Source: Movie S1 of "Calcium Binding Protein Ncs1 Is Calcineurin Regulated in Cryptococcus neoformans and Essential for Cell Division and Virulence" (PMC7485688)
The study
The authors study Ncs1, the C. neoformans version of neuronal calcium sensor 1, in this disease-causing budding yeast. They compare the wild type with a mutant lacking the NCS1 gene (ncs1Δ), testing calcium balance, stress tolerance, growth, cell division and virulence in mice.

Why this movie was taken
It is the wild-type (strain Kn99) reference for time-lapse filming of budding; a companion movie shows the mutant. Live cells sit in rich YPD medium (pH 7.45) in a glass-bottom dish coated with poly-L-lysine and the antibody 18B7, at 37°C and 5% CO2. It is a single panel of grey transmitted-light (DIC) images from a confocal microscope; there is no fluorescent marker. The methods give one image every 30 s and incubation in the chamber for 16 h; the exact span of this file is not stated, many frames in it are repeats, and no clock or scale bar is printed.

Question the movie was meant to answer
When and how do wild-type cells form buds, and what happens to the buds afterwards?

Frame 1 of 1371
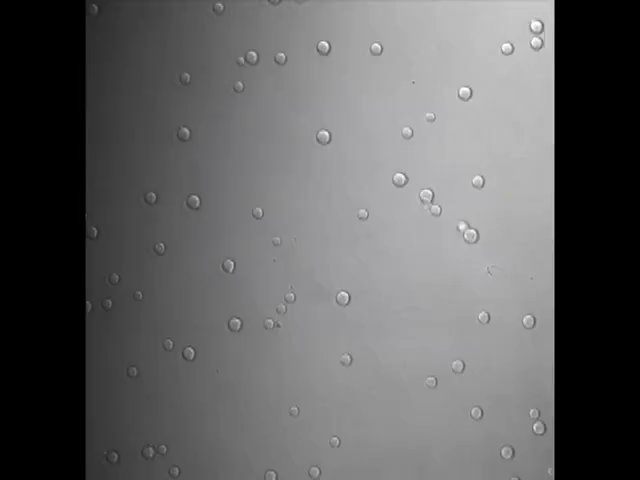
These are wild-type Cryptococcus neoformans yeasts, each a round cell with a chitin- and glucan-rich wall inside a polysaccharide capsule. DIC does not show the capsule, but the 18B7 antibody on the dish binds its main sugar, glucuronoxylomannan, and should hold mother cells in place. From other work, a cell grows to sufficient size, then polarises secretion and a septin patch to one site on the cortex, where the wall yields and a bud emerges (PMC3738472). The nucleus moves into the enlarging bud to divide and half of it returns to the mother (PMC8510536); a septum then forms and wall digestion parts the cells. Calcium signalling, through calcineurin and sensors such as Ncs1, supports growth at 37°C and stress tolerance. With NCS1 intact, this strain sets the normal timing of bud emergence, growth and release against which ncs1Δ can be judged.

At the start, most of the several dozen cells are single, smooth and unbudded, so the population is waiting before bud emergence, perhaps still adjusting to fresh warm medium. Unbudded need not mean G1 here: starved cells of this species mostly stop unbudded with replicated DNA (PMC8510536), and the culture's history is not given. Cell diameters vary about twofold, as expected of a mix of young daughters and older mothers. A few large cells touch a smaller partner; these may be mothers with buds, but one frame cannot separate attached buds from neighbours that settled together.

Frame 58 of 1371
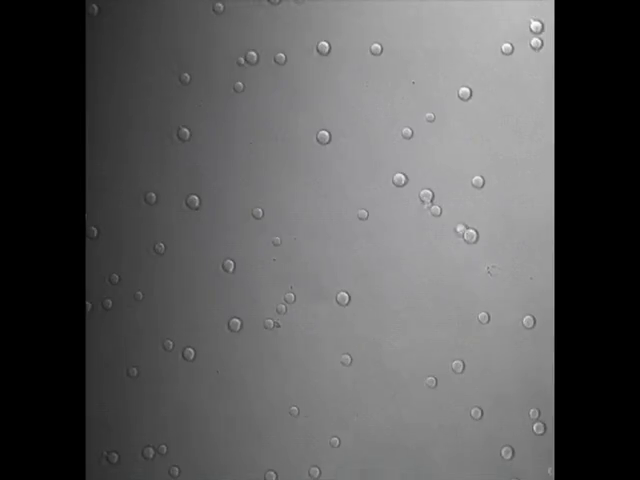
The first cells are leaving unbudded growth and starting to bud. The clearest is the large upper cell of the pair near the upper right corner: its nearly smooth outline now carries a small pointed projection on the side away from its neighbour. This is probably a new bud, made where polarised secretion delivers membrane and wall-remodelling enzymes to one patch of cortex and turgor pushes the softened wall out. Its partner and one large isolated cell toward the left show fainter bumps that need later frames to confirm. The candidates are mostly large cells, which fits a size requirement for budding but does not prove it. The wait before budding cannot be timed, because the file holds almost the same image from the start until about frame 55, and these tips then appear within a few frames.

Most other cells keep their size and position, so they remain unbudded and held by the coating. In one touching pair, the blurred smaller cell has shifted around its larger partner and come into better focus. It may be a finished daughter or a loosely settled neighbour, rather than a firmly joined growing bud.

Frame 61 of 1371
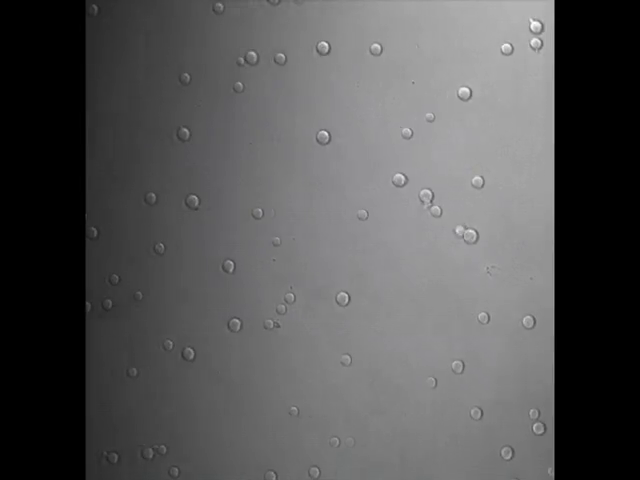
Bud emergence is spreading to more cells, though it is still at its earliest stage. In the pair near the upper right corner, the lower cell's faint bump is now a short, narrow point facing away from its partner, which strengthens the earlier reading of a bud. The upper cell keeps its projection at the same site and perhaps slightly longer, as expected if secretion and wall loosening stay focused on one patch of cortex. Near the lower left, a large cell now shows a small projection toward its smaller neighbour, and a smaller cell right of centre has a tiny speck at its edge. Either could be a bud or adhering material; only steady rounding and enlargement will tell.

A faint, full-sized cell that appears beside a single cell near the bottom is too large to have budded so quickly, so it probably drifted in above the focal plane. The blurred small cell shifts again around its large partner, which favours loose contact over a firm bud neck. Most others remain unbudded.

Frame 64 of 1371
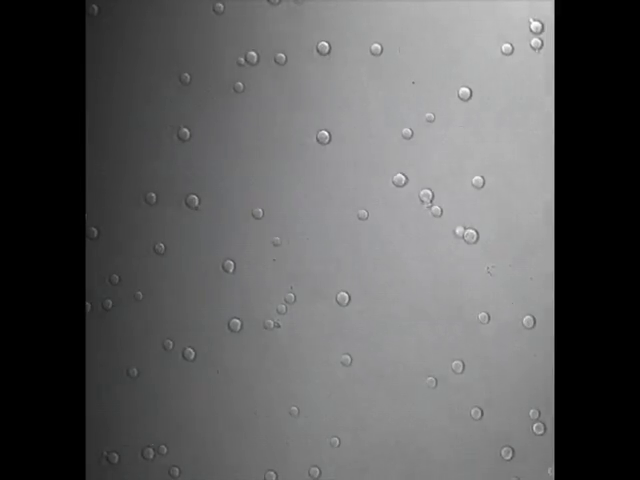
Budding is starting in a few more large cells, while the earliest buds barely enlarge over this short interval. The large isolated cell in the upper left now has a small, clearer tip at its upper edge, and the large cell below it keeps a compact bump at its lower margin. A bump that stays at one site on the cell is what a fixed polarity patch would produce, so both are probably young buds, though attached material is not excluded. In the upper-right pair, both projections remain in place without clear growth.

The speck beside the smaller cell right of centre is no longer distinct, so it was more likely loose material than a bud. The projection on the large lower-left cell now sits closer to its upper edge and remains uncertain. The faint full-sized cell near the bottom has gone, supporting the view that it was drifting unattached. Most other cells stay unbudded, so entry into budding is not synchronous.

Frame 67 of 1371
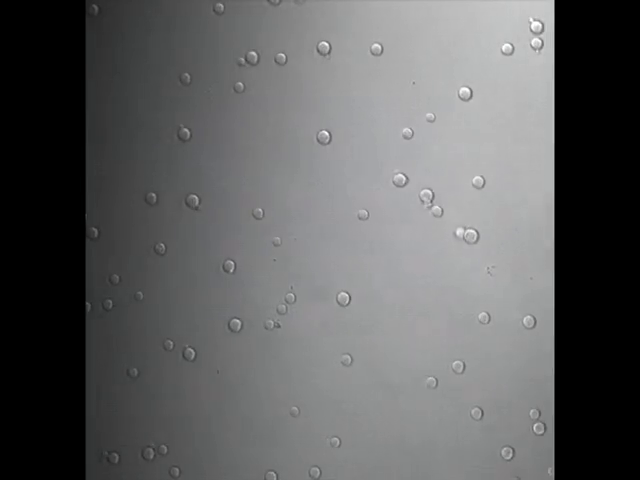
Bud emergence is spreading to more of the large cells. The large cell at top centre, smooth until now, shows a faint nub at its lower margin, and the large cell just up and left of the touching pair right of centre has a pale cap at its upper edge. A large cell in the lower left also has a slight new point on top. These are probably buds just breaking the outline, though they are faint enough to need confirmation. The isolated upper-left cell's tip now stands further from its outline at the same site, which strengthens the bud reading and suggests that wall delivery stays focused there.

The upper-right pair's buds keep their sites with little measurable growth. Small cells mostly remain unbudded, still consistent with a size requirement. The small cell beside its large partner right of centre is blurrier and brighter, so it has probably shifted in height, which again favours loose contact.

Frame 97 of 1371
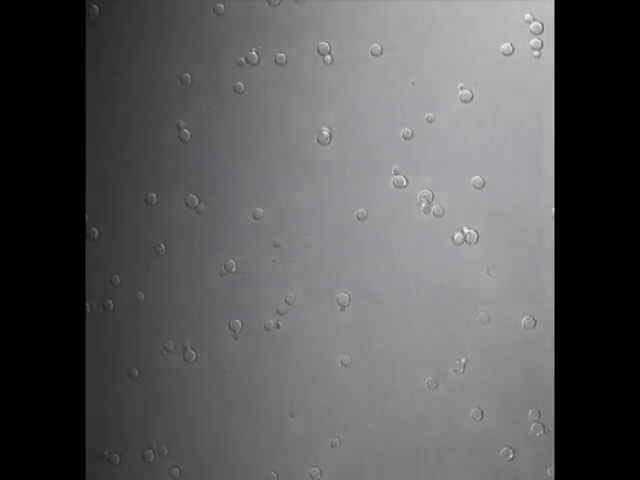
Bud growth now dominates: the large cells are directing new membrane and wall into daughters while their own diameters barely change. The points on the upper-right pair have swelled into rounded buds joined at narrow bases, as have those on the top-centre cell, the isolated upper-left cell and the cell below it. This steady enlargement at fixed sites confirms them as buds. Their rounding suggests that delivery is spreading over the bud surface after a focused start, though actin is not visible here.

More large cells start one bud each at different moments, including the one below the upper-right group and several in the lower half, so entry stays asynchronous. Most small cells remain unbudded, strengthening the size link. Right of centre, the large cell beside the blurred partner grows a tip at a separate site, further evidence that the partner is not its current bud. No daughter is clearly released. Several pale cells probably reflect focus or compression rather than lysis.

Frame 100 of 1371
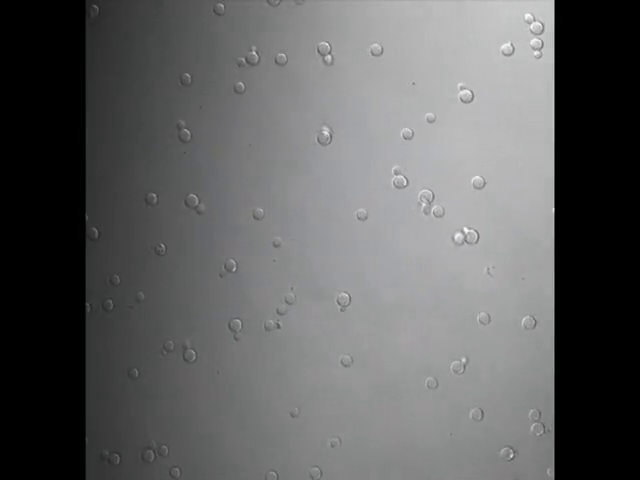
The budded mothers continue to feed growth into their daughters, but over this short interval the gain is barely measurable. The bud on the large cell near the top left, beside a smaller neighbour, stands slightly clearer from its mother, and the buds on two large lower-left cells look a little rounder. Each keeps its original site and narrow base, as expected if secretion still supplies the bud while the neck stays constricted. Focus may account for part of this.

One more cell may be starting: the single cell just left of the upper-right group now has a fine point on its upper edge, which needs to persist and swell to count as a bud. In the lower right, a cell that looked like a broken crescent is again a complete round cell with a small bud-like body at its edge. Together with other pale cells regaining their outlines, this supports compression or focus rather than lysis. No daughter visibly separates, and many smaller cells remain unbudded.

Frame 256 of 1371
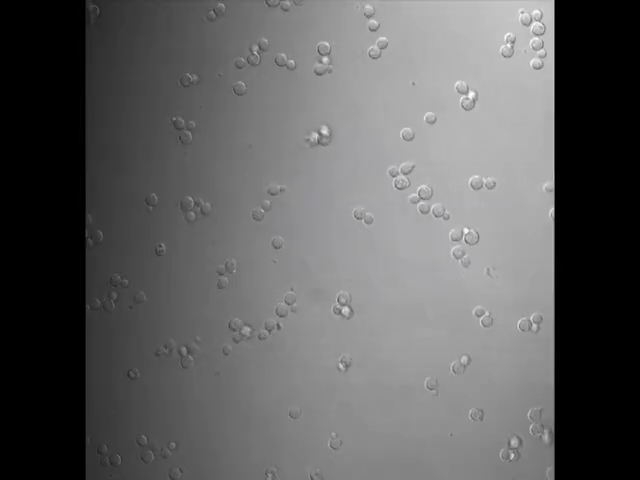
The first budding mothers are finishing one cycle and starting the next, so the population is now multiplying. The mother below and left of the upper-right group grew its bud to nearly her own size, then a second bud appeared beside the first junction. The large mother just right of centre did the same while her first daughter swung aside, and that daughter now has a pointed tip, probably its own bud. Such pivoting suggests the wall link has been cut or loosened, but many daughters stay in contact, perhaps through sticky capsule or the coating. Repeated budding near the old site fits reuse of a polarity landmark, as reported in other yeasts.

Several singles that were unbudded now carry well-grown buds. Other smaller cells enlarge without budding, such as the one left of centre, consistent with continuing G1 growth. Mothers mostly hold their places, while a few cells appear in formerly empty areas, probably freed daughters or drifting cells resettling.

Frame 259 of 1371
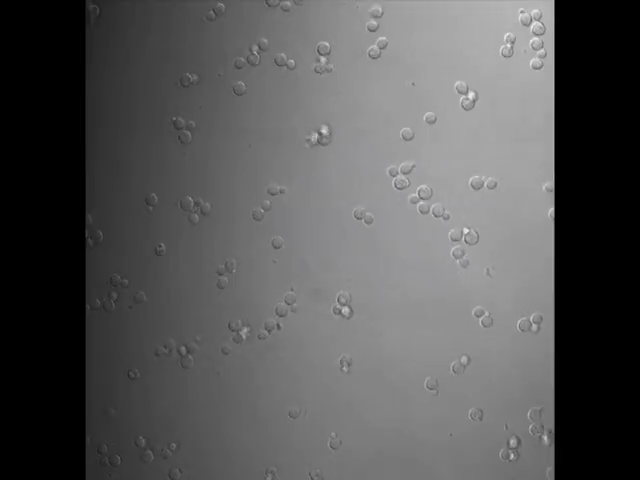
Wild-type daughters are loosening from their mothers while new buds form beside the old junctions. In the cluster left of centre, the lower daughter moves outward from the large mother and a gap opens between them, with a small body, probably a newer bud, beside the gap. This is the clearest sign so far that a neck has been cut. Septum formation and wall digestion probably came earlier, so the movement shows a link already lost, perhaps helped by the growing body pushing the daughter aside.

In the pair right of centre near the right side, the smaller cell shifts slightly outward and a tiny nub shows at the junction, possibly the mother's next bud. A daughter below the right-hand trio also pivots, consistent with loose contact. Just right of top centre, the upper cell that swings around a single is a newcomer carried in from the edge of the field, so its movement says nothing about a cut neck.

Bud sizes elsewhere hardly change, as expected over so short an interval: release can be abrupt, whereas bud growth is slow. Several unbudded singles remain unchanged.

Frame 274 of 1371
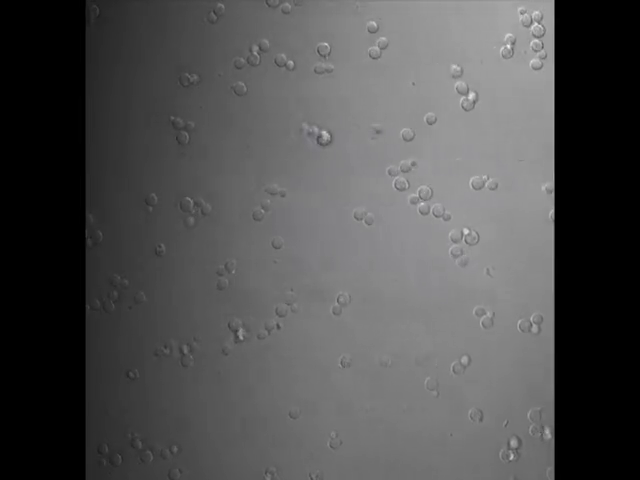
Release is now visible: two daughters come away from their mothers and drift off while other mothers keep budding. The bright body between the top-centre mother and her first daughter leaves, and a fine new point already marks the mother's vacated side, so she begins her next bud at about the moment this one goes. A bright cell from the lower-centre trio also breaks away. A third traveller is not a release: the cell that had just drifted in and brushed the single right of top centre is carried on across open medium to the upper right-hand trio. Since all three move the same way and *Cryptococcus* has no motility, fluid flow or tilt probably carries them; it may also pull apart contacts held only by capsule. The mothers stay put, consistent with stronger coating adhesion.

Right of centre, the daughter's pointed tip has rounded into a small bud on a narrow neck, confirming that she has begun her own cycle. The nub at the junction of the right-side pair is clearer, supporting a new bud there, and the large single at upper left shows a possible new tip. Most others barely change.

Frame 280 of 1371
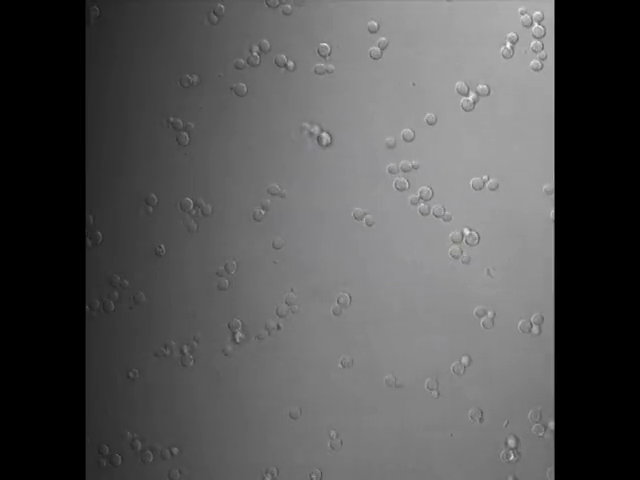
The newly released daughters are settling again, while budding cells stay put and grow too slowly to show much change. The blurred body to the left of the two singles above centre is the daughter shed by the top-centre mother, now slowing and turning into a round cell. The faint one in the lower centre, which sharpens into a cell with a small appendage, possibly a bud, comes from the direction of the lower-centre trio and is probably its lost daughter. Both probably sank toward the dish, so these new neighbours were born in this field but some way from where they now sit, and local gain in cells is not a count of local births.

The newcomer at the upper right-hand trio moves around the oval upper cell and lodges beside the bright bud. Its shape hardly changes, so this is probably passive rolling until capsule or coating catches it, not new budding. In the cluster left of centre, the lower daughter moves slightly farther out, supporting a severed neck. The new bud in the right-side pair keeps its site and size. The large single in the lower right shows a clearer nub at its lower edge, probably a bud, although focus may contribute.

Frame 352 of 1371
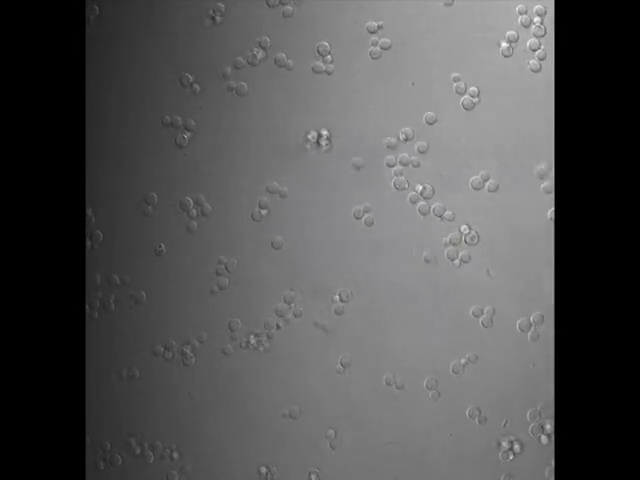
A new round of budding is under way in both mothers and former daughters, and the new buds enlarge fast enough to follow. In the upper right-hand trio, the oval cell pushes out a fine tip away from its neighbours, which rounds into a bud on a narrow base. The large mother below the short row right of centre starts a bud toward that row, and the pair near the middle gains one beside its junction. The junction bud in the right-side pair swells at its site, while the nubs on the upper-left and lower-right singles are now confirmed buds. This fits polarised secretion followed by growth over the whole bud surface.

The newcomer lodged in the trio stays long enough to start a small bud of its own, then leaves abruptly and is seen drifting off with that bud still attached. Its own neck thus holds against a force that breaks its contact with the trio, so the contact was only weak adhesion. Other blurred cells drift in and settle, so not every added cell was born here. A few singles still have not budded.

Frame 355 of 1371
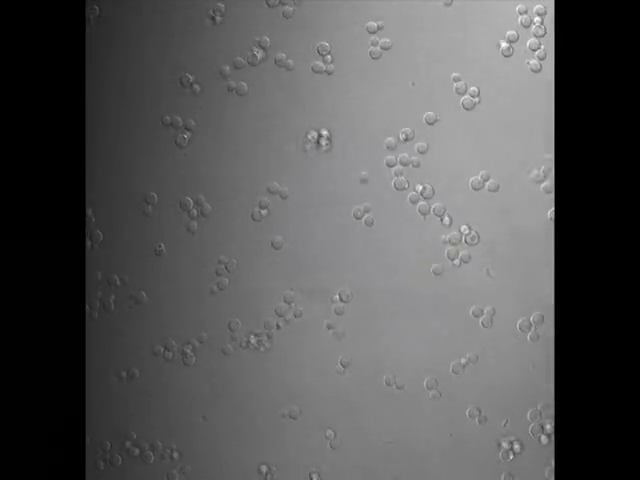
Bud emergence continues in cells that have just reached that point, and the first step looks quick compared with the slow swelling that follows. The single cell below and left of the upper right-hand trio had a smooth outline and now carries a fine tip on its right edge. On the lowest cell of the upper-right group, a pale nub already at its upper left now stands out as a tiny knob, and a cell in the chain right of centre shows a short point below. All three are probably new buds, with secretion focused on one softened patch of wall, but they still need to swell to be confirmed. Established buds barely enlarge.

Next to that chain, a daughter swings around its mother and looks brighter, as if tilted upward. Its neck has probably been cut or loosened, and a tiny body earlier visible at the junction, perhaps the mother's next bud, may have helped push it aside.

Several blurred cells drift between the fixed ones, and one below the lower right-of-centre cluster comes into focus, another arrival rather than a birth.

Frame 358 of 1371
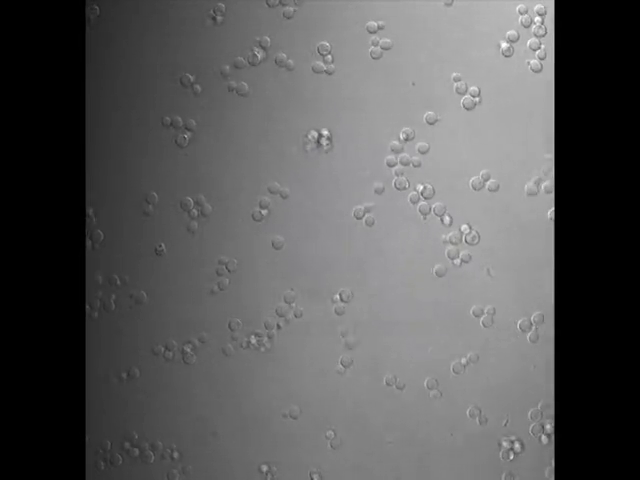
The newest buds are becoming established, while cells without a firm hold continue to be carried between the fixed mothers. In the chain right of centre, the short point below one cell has become a small knob on a narrow base at the same site. This strengthens its reading as a bud and fits continued secretion to one patch of cortex. The fine tips on the single cell below the upper right-hand trio and on the lowest upper-right cell persist without clear growth. Larger buds barely change.

The single cell above the short row shifts toward it, and a blurred cell and a faint lower-centre pair drift the same way, as passive flow would produce. Near the right edge, a blurred cell with a smaller body close behind it is also in transit past a fixed neighbour, so it is a passing cell and not a birth beside that neighbour. The small upper cell of the central trio smears sideways, so it may be loosening, though compression could contribute. The daughter that swung beside the chain now stays put, still bright.

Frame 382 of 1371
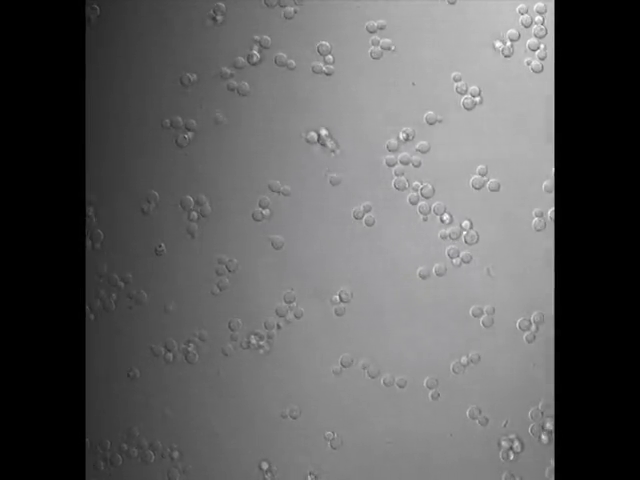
Polarised growth has carried the newest tips into true buds. The fine points on the single cell below the upper right-hand trio and on the lowest upper-right cell have swollen into small round knobs on narrow bases at their original sites, which confirms both. The right-hand cell of the trio just right of top centre now bears a tiny bud on its outer side, and the single just left of centre, unbudded until now, has a fresh point that still needs to swell. Late singles thus seem to be delayed rather than arrested.

At upper left, a mother loses her daughter: the full-grown cell lets go and drifts off, leaving the next bud already enlarging at the old junction. As at the top-centre mother, the new bud is in place before the old daughter goes, so rebudding does not wait for physical release.

Weakly held cells keep travelling the same way. A blurred cell passes down beside the chain and stops next to a single below it, and the faint lower-centre pair comes to rest beside another pair. The pair passing the right edge also comes to rest, its smaller partner still attached, consistent with an uncut neck or sticky capsule. The central clump loosens, and a cell appears below it, probably shed.

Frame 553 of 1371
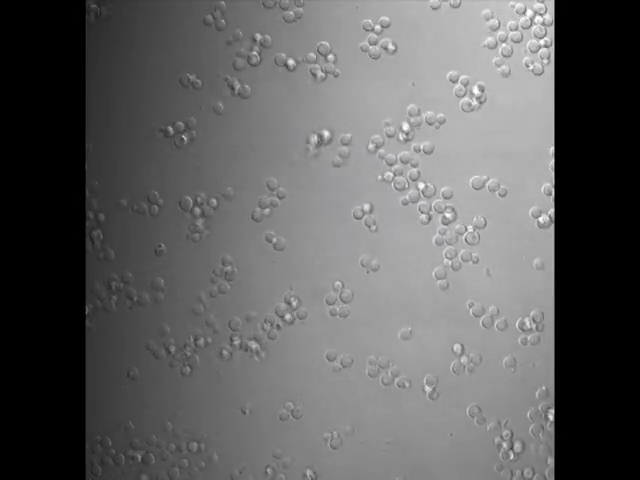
The wild-type mothers are now budding repeatedly, and their daughters have entered the cycle too, so single founders have become small colonies. Right of the chain, the large mother of the trio loses her upper daughter, the second, to the flow. A junction nub swells into her third bud, which also lets go and drifts away, and she already carries a small fourth. Her remaining first daughter meanwhile starts and enlarges a bud of her own on the side away from the mother. Reusing the region beside the old neck is consistent with a lasting polarity landmark.

The knob on the single below the upper right-hand trio grows past half its mother's diameter, and a tiny possible next bud appears nearby. The fresh point on the single left of centre becomes a large bud, confirming delayed entry rather than arrest.

Many daughters stay clustered, some bright and blurred as if pushed above the mothers, while others wash away. The short chain beside the central clump appears late; it may be shed from the clump or newly arrived, so cell counts mix birth with drift.

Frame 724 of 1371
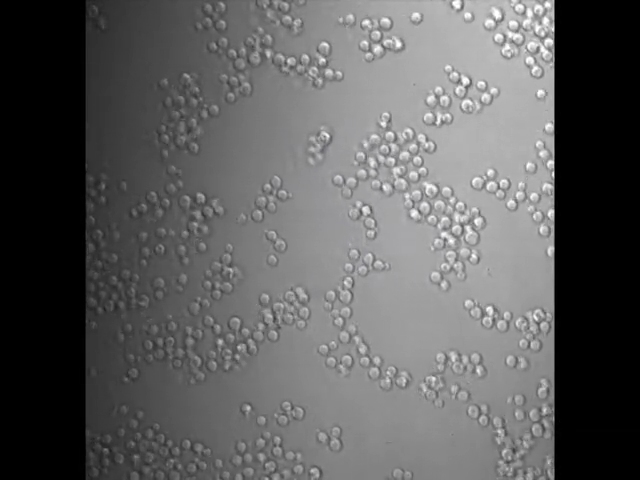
The wild-type colonies are multiplying through repeated budding and spreading along the dish until neighbouring families merge. In the short row at the right, a small bud beside the large mother's junction swells to nearly full size, and another cell grows from a bud beneath her daughter. The upper right-hand trio's family first packs together, then loosens as daughters move outward, while its upper cell makes a new bud on a narrow neck. Continued bud production fits ongoing polarised secretion and cell separation, though septa are not visible.

At the upper end of the chain colony, a few bright cells lying over their mothers slide aside, and more cells are added around them. After a focus change part-way through, nearly every cell has a dark rim and bright centre. The flatter look of the colony and the apparent shrinkage of its cells are therefore not reliable evidence that stacks collapsed or cells became smaller.

Movement still mixes families: a small group from the top of the chain colony is carried to a place just below the trio, and a budded cell drifts in beside it. There is no clear sign that budding has stopped.

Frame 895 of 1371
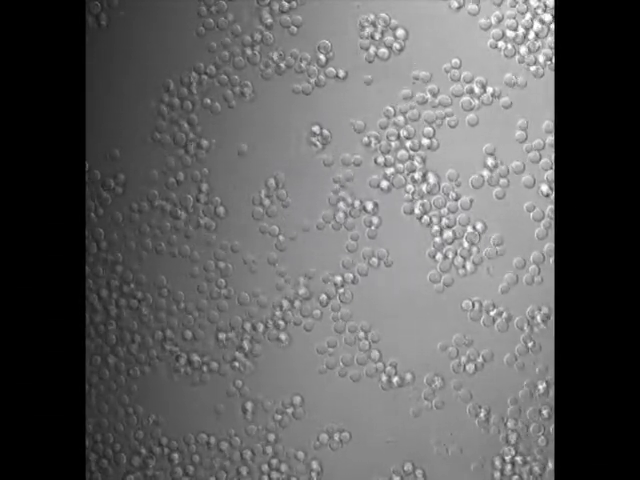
The wild-type population is still multiplying, and crowded families now build upward as well as outward. The top-centre family is the clearest local growth: it fills in steadily at one place, from a loose group of about ten cells to a compact rosette of nearly twice that. This fits continued budding by mothers and daughters that stay together, perhaps through capsule contact. Around the chain right of centre, many bright cells now overlap others, probably because new daughters have little free surface beside their mothers and are pushed above them. When this layering arose is uncertain, since it becomes distinct as the focus changes.

Cells also bridge the gap between this colony and the upper right-hand family, and the lower left becomes a nearly continuous lawn. Some are probably arrivals: the small isolated cluster above centre sheds a few cells before becoming compact. Cells look broader and thinner-rimmed after the focus change, so this is not evidence of swelling. Individual necks are hard to follow in the crowd, but growth shows no obvious plateau.

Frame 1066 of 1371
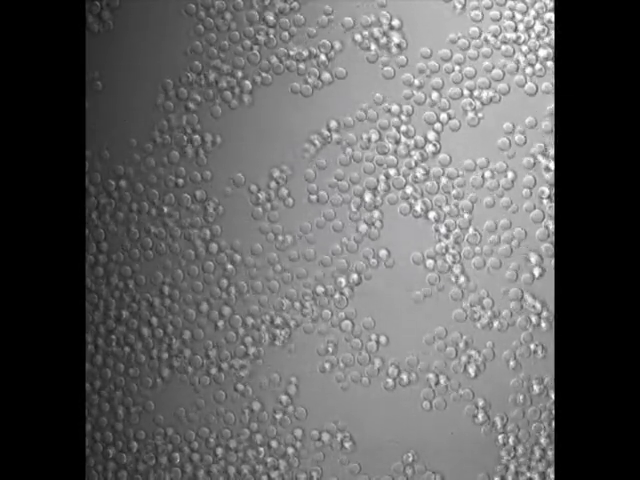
The wild-type cells keep multiplying, and separated daughters are filling the open dish between families. The upper right-hand family joins the corner colony as the gap gains round single cells bit by bit. A flat sheet also widens to the right of the chain, most clearly late in the interval, while the lower chain looks less stacked. Cells there probably slid off the pile after neck cutting, though drift may add some. The lower-left lawn spreads toward the centre as well.

Many lawn cells sit slightly apart rather than wall to wall, which would fit capsules, invisible in DIC, acting as spacers.

The top-centre rosette stays compact for most of the interval, then abruptly loosens, with cells displaced around it. At least the displaced members were probably held by weak contacts rather than intact necks. The small cluster above centre opens into a row and meets the neighbouring colony. Small bodies at some cell edges suggest budding continues, but crowding hides most necks, and no plateau is evident.

